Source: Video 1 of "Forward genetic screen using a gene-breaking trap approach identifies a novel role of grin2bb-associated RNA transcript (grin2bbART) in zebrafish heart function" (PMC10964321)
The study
The authors insert a gene-breaking transposon at random in the zebrafish genome, raise the resulting lines, screen their offspring by eye for visible abnormalities, and characterise one line, here called bh. The insertion lies in intron 2 of grin2bb, in reverse orientation.

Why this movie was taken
It is part of the basic description of the line. Two live fish are filmed together in one field, in ordinary transmitted light with no fluorescent marker shown. The upper fish is labelled +/+ (wild type), the lower -/- (homozygous for the insertion). For heart recordings the paper describes tricaine-anaesthetised fish, 2 to 8 days post fertilisation, filmed under a dissecting microscope with a video camcorder. Exact age, frame interval and scale are not given; no clock is printed. Many frames in the file are repeats (about 496 distinct of 1982).

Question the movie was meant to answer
How do the appearance and beating of the heart compare between the two genotypes?

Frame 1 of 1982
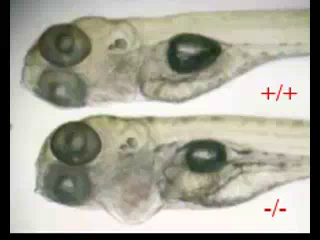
These are two zebrafish larvae, probably at least 5 days old because both have gas-filled swim bladders. In a larva, venous blood enters a thin-walled atrium, which fills a muscular ventricle; the ventricle ejects through the bulbus arteriosus toward the gills and body. Pacemaker cells at the inflow trigger each beat, and valves limit backflow. Because oxygen also diffuses through the skin, larvae of this age can survive with poor circulation, so a failing heart can be watched in a living fish. The experiment asks how heart form and beating differ when both chromosomes carry the insertion in grin2bb, which encodes an NMDA-receptor subunit. The reverse orientation leaves open whether loss of that subunit is the cause.

The homozygote already has pericardial oedema: fluid distends its pericardial sac into a clear bulge below the throat, around a reddish, probably blood-filled heart. The wild type's heart region stays flush with the body. The mutant's swim bladder is smaller and a clear space lies under its gut, perhaps fluid there too, yet eyes and otoliths have formed, so development has not failed globally. Weak pumping could raise venous pressure and cause this, but leaky vessels or poor kidney function could as well. One still cannot show contraction.

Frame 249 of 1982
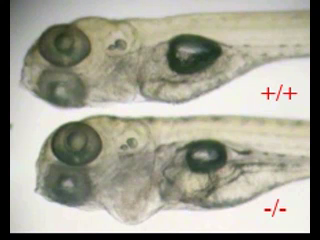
The mutant heart is stopped for almost all of this interval and restarts only at its end. Up to about frame 229 the dark, haemoglobin-tinted tissue sits still low in the oedematous sac, moving no more than the trunk, while the wild-type heart behind the jaw beats steadily about 22 times. At the 188 beats per minute reported for unanaesthetised control larvae (PMC11413934) that would be roughly 7 seconds, and the pause began before filming. No part of the mutant heart pulses visibly, so the pacemaker, or conduction out of it, has probably failed, rather than conduction between the chambers. Venous blood held in slack chambers would explain the deep tint. In isl1-mutant zebrafish, a pacemaker defect likewise silences atrium and ventricle together for 10 to 20 seconds (PMC3473062).

The first contraction comes near frame 233: the tinted patch nearest the gut shrinks toward the inflow, refills, and empties again at 249 as the lower part of the heart swells toward the sac's tip. That sequence suggests an atrium filling a ventricle, though no chamber border is resolved. The sac's rim, still during the pause, starts to move with the beat.

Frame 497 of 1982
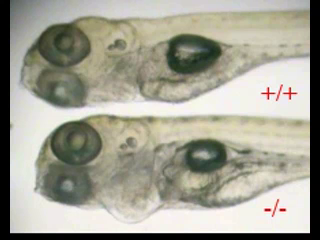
The mutant heart now beats without interruption and clears the blood held during its pause. It makes about 16 beats while the wild type makes 23, so it runs at roughly 70% of its sibling's rate; with fewer than three images per wild-type beat, that ratio assumes no faster wild-type beat was missed. The deep haemoglobin tint fades within the first few beats, as expected once contraction moves blood out of stagnant chambers. A rear, upper region near the gut and a lower region toward the sac's tip brighten and darken half a cycle apart. The wild-type heart shows the same alternation, so these are probably atrium and ventricle, still coupled one to one. Each mutant beat also shifts the sac's thin wall, because the incompressible oedema fluid must move with the heart.

Behind the heart, the mutant gut gradually rearranges its folds beneath the swim bladder while the bladder stays nearly in place. Smooth-muscle contraction, which works independently of the heartbeat, is a reasonable explanation, although fluid around the gut may let it slide.

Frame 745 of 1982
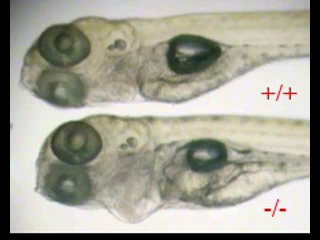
The mutant heart keeps a regular beat but slows. It makes about 15 beats to the wild type's 23, and its rate slips from about 70% to about 63% of its sibling's, while the wild type hardly changes. The two fish share one dish, so a general drop in temperature or deepening anaesthesia should have slowed both; the change belongs to the mutant, unless it is more sensitive to the drug. Rear and lower regions still alternate once per beat, so the slowing probably starts at the pacemaker rather than as beats dropped between chambers. The pale, drawn-back heart and tapered sac at the end are one phase of a beat.

The mutant gut changes on a slower scale. Its pale, rounded segment narrows and the folds behind it crowd together while the body lifts only slightly, and the folds do not follow those lifts closely. That supports smooth-muscle contraction over tilt, though I see no travelling wave. The wild-type gut changes less.

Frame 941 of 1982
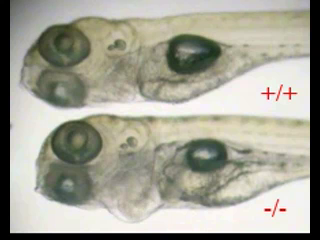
The mutant heart continues its slow, regular beat: about 12 beats to the wild type's 18, a little over 60% of its sibling's rate and still drifting down. The haemoglobin-tinted patch toward the rear of the sac fills and empties in the same place on every beat, in opposition to the region lower in the sac. Venous blood enters the heart from behind, so the rear patch is probably the atrium and the lower part the ventricle, although no valve or chamber border is resolved. Strict one-to-one alternation argues against block between them. It shows blood shifting between chambers but does not measure what leaves the heart.

The oedema persists, and the sac's lower end rounds and tapers with the beat. The mutant gut keeps its folded arrangement, with small changes that follow slight movements of the body. The wild-type heart alternates its own two regions more quickly and without a pause.

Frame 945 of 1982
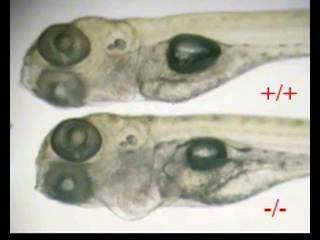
The mutant heart passes through part of one beat in these two successive images. The tissue that reached well down the sac draws up, leaving clear fluid at the lower end, while the haemoglobin-tinted patch at the rear darkens again. That fits the lower region, probably the ventricle, contracting as the atrium behind it refills.

The mutant's body also lifts suddenly: eye, back, swim bladder and gut rise together, and its upper eye moves more than its lower, so it rolls slightly too. The wild type shifts only about a quarter as far. Dozens of earlier mutant beats passed without such a jump, so recoil from an ordinary heartbeat is unlikely; a brief body-muscle twitch under incomplete anaesthesia fits better. The sac rises with the body, so its rise is not a sign of contraction. The gut folds shift with the roll, without evidence of a separate gut contraction.

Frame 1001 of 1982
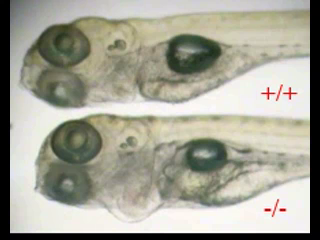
The mutant heart makes about three beats while the wild type makes five, so it now runs at only about 60% of its sibling's rate, its slowest so far. Its haemoglobin-tinted rear patch fills and pales once per beat in the same place, with the lower region changing in opposition, so the chambers remain coupled even as the rhythm slows. That points to slow initiation at the pacemaker rather than beats lost between atrium and ventricle.

The mutant's body sinks gradually back from its sudden lift while the heart continues cycling. A fast rise and slow return, spread over several heartbeats, fits a muscle twitch followed by passive relaxation better than cardiac recoil. The gut folds return toward their earlier arrangement as the body settles, so tilt probably explains them here. The oedema persists.

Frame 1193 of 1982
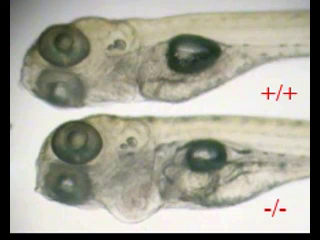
The mutant heart stops. It makes nine more slow beats at about 60% of the wild type's rate, and the last contraction comes near frame 1153. The lower region then relaxes as after any beat and the rear patch refills, but the next contraction, due near frame 1171, does not come. The wild type keeps beating in the same dish, making about 18 beats over the interval. Both parts of the mutant heart fall silent together, so the impulse probably fails at the pacemaker or in leaving it. The gradual slowing beforehand fits a failing pacemaker, though vagal inhibition or unusual sensitivity to the anaesthetic could do the same.

Blood then begins to collect: the haemoglobin-tinted tissue rounds up and darkens low in the oedematous sac and stays that way to the end. Venous return into a slack heart would explain this.

The mutant gut's pale segment becomes rounder and more sharply set off. Much of the fold change in this interval follows the body settling after its earlier lift, so it is weak evidence for gut muscle.

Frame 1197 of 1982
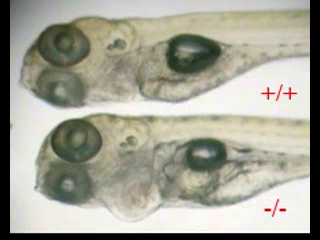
The mutant larva makes a small, quick body movement while its heart is stopped. Its upper eye, otoliths, swim bladder and gut rise within two successive images, and the wild type beside it shifts much less. This is another fast lift like the one near frame 945. No mutant heartbeat has occurred since about frame 1153, so the heart cannot have pushed the body. A muscle twitch under incomplete anaesthesia is the likelier cause, which would mean that nerve and trunk muscle are still active while the heart is silent.

The gut folds behind the pale segment look less sharply separated. So sudden a change, with the body moving, is better explained by slight tilting than by slow smooth muscle.

The haemoglobin-tinted heart stays in place low in the oedematous sac with no contraction, and the sac rises with the body.

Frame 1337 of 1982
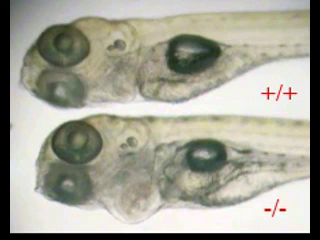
The mutant heart stays stopped throughout, while the wild-type heart makes about 13 beats beside it. Nothing in the mutant's pericardial sac pulses; its heart moves no more than the trunk. Instead it fills slowly. Its haemoglobin-tinted tissue deepens and spreads over the whole interval, in both the rear and the lower part of the heart, as expected if venous blood drains into chambers that no longer empty. A steady deepening in one direction is the opposite of a beat, which reverses. Contractions too small for this coarse video could be missed, but not beats like those the heart made earlier.

The mutant's body settles back soon after its brief lift and then holds nearly steady, apart from smaller movements. Its gut folds end in a straighter, more slanting arrangement, and their pattern follows the body's height closely, so tilt explains most of it. The oedema persists.

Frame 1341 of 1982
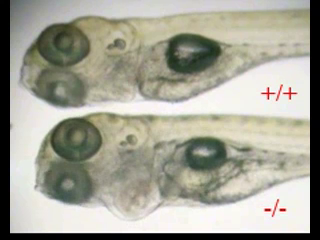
The mutant larva lifts again while its heart is still stopped, the largest jump so far, and it also rolls slightly about its long axis. Its upper eye, otoliths, swim bladder and gut rise together, while the lower eye hardly moves. The wild type shifts the same way by about a third as much, so a small disturbance of the water or dish may contribute, but most of the movement belongs to the mutant. Without a heartbeat, cardiac recoil cannot be the cause; a body-muscle twitch under incomplete anaesthesia fits.

The straight, slanting gut folds change to a more crossed pattern at the same moment. They did much the same in the lift near frame 945, so the roll probably overlays the folds differently. The wild-type beat runs through this moment without a clear break, so there is no sign of a long skip in the recording.

The tinted heart keeps its shape low in the oedematous sac, and the sac rises with the body.

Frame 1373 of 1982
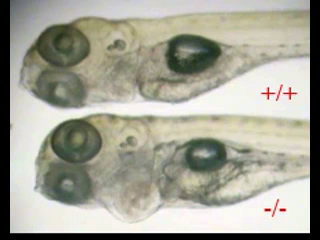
The mutant heart remains stopped, and nothing here is a partial beat. Its haemoglobin-tinted tissue holds a rounded, dark form low in the oedematous sac with clear fluid around it, while the wild-type heart makes about three beats. Small differences in tint from moment to moment are no larger than those elsewhere in the fish; the slower deepening fits blood continuing to collect in relaxed chambers.

The mutant's body settles back in small steps after its abrupt lift, and the sac goes down with it. A fast rise and slower return suit a brief twitch followed by passive relaxation. The body has not fully returned to its earlier position, which explains why the gut folds keep part of their crossed pattern. A roll that has only partly reversed therefore accounts for both, without a separate gut contraction.

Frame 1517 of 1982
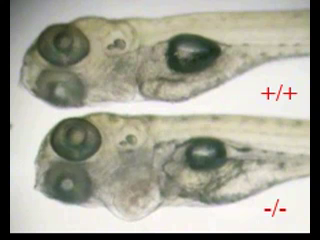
The mutant heart is still stopped, now for about 33 wild-type beats since its last contraction, 13 of them in this interval. Its haemoglobin-tinted tissue is large and dark low in the sac and reaches about the deepest tint of this pause. It does not spread and fade in cycles; blood simply stays in the relaxed heart, while the wild-type heart beside it keeps its rhythm. Skin uptake of oxygen probably helps the larva tolerate the loss of circulation.

The mutant's body is not still. It settles, jumps near frame 1441, settles again and rises once more toward the end. Its gut folds straighten into slanting bands as the body sinks and become more crossed with each rise. So close a match makes roll the better explanation than smooth-muscle contraction. Twitches continue even though blood is not being pumped, so they do not depend on the heartbeat.

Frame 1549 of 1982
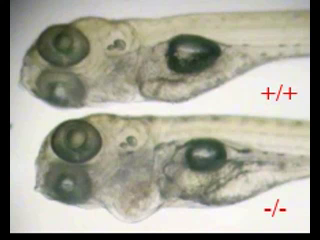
The mutant heart does not beat in this interval, while the wild type makes about three beats. The haemoglobin-tinted tissue stays dark low in the oedematous sac, with no pulse in either the rear or the lower part, so blood is still being held rather than moved. The sac's tip descends about as far as the body, which is no sign of filling.

The mutant's eye, otoliths and swim bladder sink together after the recent lift, while the wild type moves less. Over the same images its gut folds gather step by step into a tighter oblique band, and the pale area stands out more clearly. The folds have tracked the body's roll through recent lifts and returns, so the slow roll back explains this change better than a sustained contraction of gut muscle, which I cannot exclude. No wave travels along the gut.

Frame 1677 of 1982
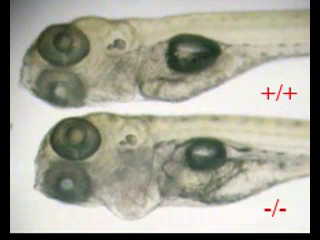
The mutant heart restarts. It stays dark and motionless until about frame 1641, then contracts near 1645, 1661 and 1674. From its last contraction near 1153 to this first one, the wild type made about 45 beats; at the 188 per minute reported for unanaesthetised control larvae (PMC11413934) that is roughly 14 seconds, similar to the 10 to 20 second sinus block of isl1 mutants (PMC3473062). The rear tinted patch shrinks first, then refills, as in the restart near frame 233, and the rear and lower regions soon resume their alternation. Spontaneous return with both regions coupled suggests that the muscle could contract all along but received no impulse.

The haemoglobin tint begins to clear over these beats, so the paler heart at the end reflects both collected blood moving out and the phase of the beat. The sac's wall moves with the heart again.

The mutant's head lifts at the end, more than its swim bladder, while the wild type hardly moves. Lifts like it also occurred while the heart was stopped. The gut folds follow the body's position.

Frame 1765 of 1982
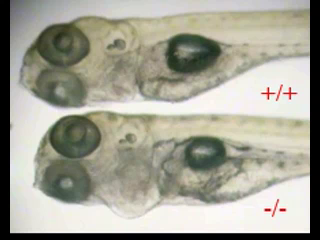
The mutant heart beats steadily again, about five beats to the wild type's eight, close to 70% of its sibling's rate and faster than the 60% it had slowed to before its last pause. There is no blood-poor stretch or missed beat: the haemoglobin-tinted rear patch fills and pales on every cycle, in opposition to the lower region. Overall the heart is much paler than while it was stopped, so collected blood has been cleared and each beat now handles a smaller amount. The paler rounded contour above the rear patch is not needed to separate the two alternating regions, which are probably atrium and ventricle.

The mutant's body rises, sinks partway and rises abruptly again near frame 1741, rolling as it does so, since its upper eye moves most. The gut folds loosen into a crossed pattern with these rises, which favours tilt over contraction. The wild type stays almost still, apart from its regular heartbeat.

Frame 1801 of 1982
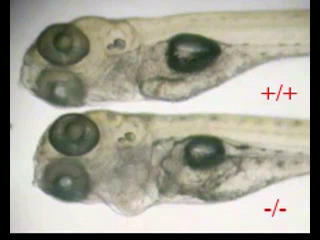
The mutant heart makes about two ordinary beats while the wild type makes just over three, so its rate holds near 70% of its sibling's. The change from a compact, haemoglobin-tinted patch to a pale, drawn-back heart and tapered sac is a difference in beat phase between sampled moments, not a lasting state. Rear and lower regions continue to alternate, and successive mutant beats are evenly spaced, so the restarted rhythm is regular. Alternation shows blood shifting between regions but does not measure forward output.

The mutant's head creeps upward, more than its swim bladder, reaching its highest position so far, so the body keeps rolling slowly. The crossed gut folds persist with it. The wild-type heart beats evenly behind the jaw.

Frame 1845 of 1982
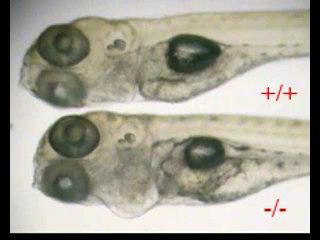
The mutant heart continues its regular rhythm, with two to three beats to the wild type's four. Its haemoglobin-tinted rear patch fills and empties once per beat, and the sac rounds and tapers with it, so a pale, tapered moment here is part of the cycle and not an arrest. Beat spacing has stayed even since the restart, without the progressive slowing seen before the last pause. Blood clearly moves within the heart, though how much leaves it is not measured.

The mutant's upper eye sinks more than its lower eye or swim bladder, so the body is rolling back. The crossed gut folds realign into a slanting band in step with that roll. This pairing favours tilt, though muscle could still contribute. The wild-type fish shifts slightly as a whole while its heart keeps beating faster than the mutant's.

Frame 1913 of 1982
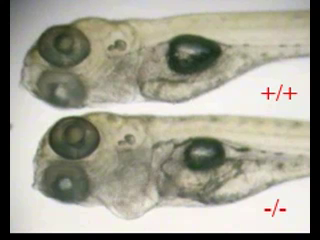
The mutant heart makes about four beats to the wild type's six, still evenly spaced and near 70% of its sibling's rate. Its haemoglobin-tinted rear patch and the lower region keep alternating. At the end the heart is pale with tissue close to the sac's tip, a moment when the lower region is swollen and the rear has emptied, as expected when the atrium has just filled the ventricle. The tint is much weaker than during the pauses, so blood is no longer pooling, but the oedema persists.

The mutant's eyes, otoliths and swim bladder sink a little, and from about frame 1865 both fish begin to sway together, which points to a disturbance of the dish. The gut's slanting folds draw into a narrower oblique band as the mutant's body returns from its greatest roll. Tilt can explain that, and smooth muscle is possible but not shown.

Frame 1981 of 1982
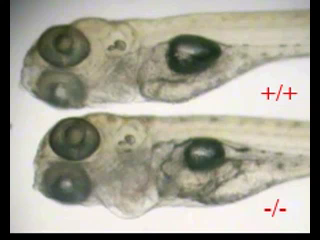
The mutant heart is still beating at the end, with four beats to the wild type's nearly six. The tint that returns and fades low in the sac is its beat, and the cleared tip in the last frame is one phase of it.

Both fish sway together here, so the mutant's final head movement is mostly shared and says little about its own muscle. The gut's oblique band loosens into more separate folds; with the fish being moved, I would not read this as muscle relaxing.

Over the whole film the mutant heart makes about 79 beats and the wild type about 182. The mutant is silent before about frame 233 and again from about 1153 to 1645, and beats at roughly 60 to 73% of its sibling's rate in between and afterwards. Blood builds up in the heart during the second pause and clears when beating returns. The oedema persists throughout. The movie does not measure forward output, nor show whether grin2bb loss is responsible.

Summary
In a zebrafish larva, pacemaker cells at the inflow trigger the atrium, which fills the ventricle. Here the homozygote's heart stops and restarts while its wild-type sibling's beats without a break. From frame 1 the homozygote has pericardial oedema, and its heart is motionless until about frame 229. It beats regularly from 233, slowing from about 73% to 60% of the wild type's rate, and makes its last contraction near 1153. It then stays silent until about 1645, while the wild type makes about 45 beats, and beats again to the end at about 70%. In both fish a rear and a lower region alternate half a cycle apart, probably atrium and ventricle; in the mutant both stop and restart together. The mutant heart is dark with haemoglobin during the first pause, darkens progressively during the second (1193–1517) and pales within a few beats of each restart, as expected if venous blood collects in a slack heart. The oedema persists throughout. The body also makes abrupt lifts (945, 1197, 1341, 1441, 1741), several while the heart is stopped.

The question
The movie answers this for one fish of each genotype. Appearance: the homozygote has a swollen, fluid-filled pericardial sac around a blood-tinted heart in every frame; the wild type has none. Beating: the wild type makes about 182 evenly spaced beats, the homozygote about 79, through a slower rate and two long pauses (1–229, cut off by the start of filming, and 1153–1645). No clock is printed, so rates are relative; at the 188 beats per minute reported for unanaesthetised control larvae (PMC11413934) the second pause would last about 14 seconds. Fewer than three distinct images per wild-type beat leave a still faster wild-type rhythm possible, which would only widen the gap. Contractions too small for this resolution could persist in the pauses. Forward output is not measured, and one pair cannot show that the insertion, or grin2bb loss, is the cause.

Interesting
First, both regions of the mutant heart fall silent together (1153–1645), and the alternation returns soon after restart. This fits pacemaker failure or exit block more than block between atrium and ventricle, and resembles the 10–20 second sinus block of isl1 mutants (PMC3473062). The joint silence is clear; the cause is a guess. Calcium or voltage imaging from the inflow through both chambers would locate it.

Second, the mutant slows steadily before the second pause (249–1153) while its sibling hardly changes, then restarts faster. A tiring pacemaker, vagal inhibition or greater sensitivity to tricaine could each do this; loss of an NMDA-receptor subunit might act through nerves, but nothing here shows it. Recording without tricaine, adding atropine, and testing rescue and an independent grin2bb allele would separate these.

Third, the mutant lifts abruptly even while its heart is stopped (1197, 1341, 1441), so the heartbeat does not cause those lifts; muscle twitches are likely. From about frame 745 its gut folds mostly follow this roll, so only the earlier changes (497–745) support gut motility. Its swim bladder is also smaller, about two-thirds of the wild type's projected area. Paralysed siblings and gut-motility maps would test the gut reading.

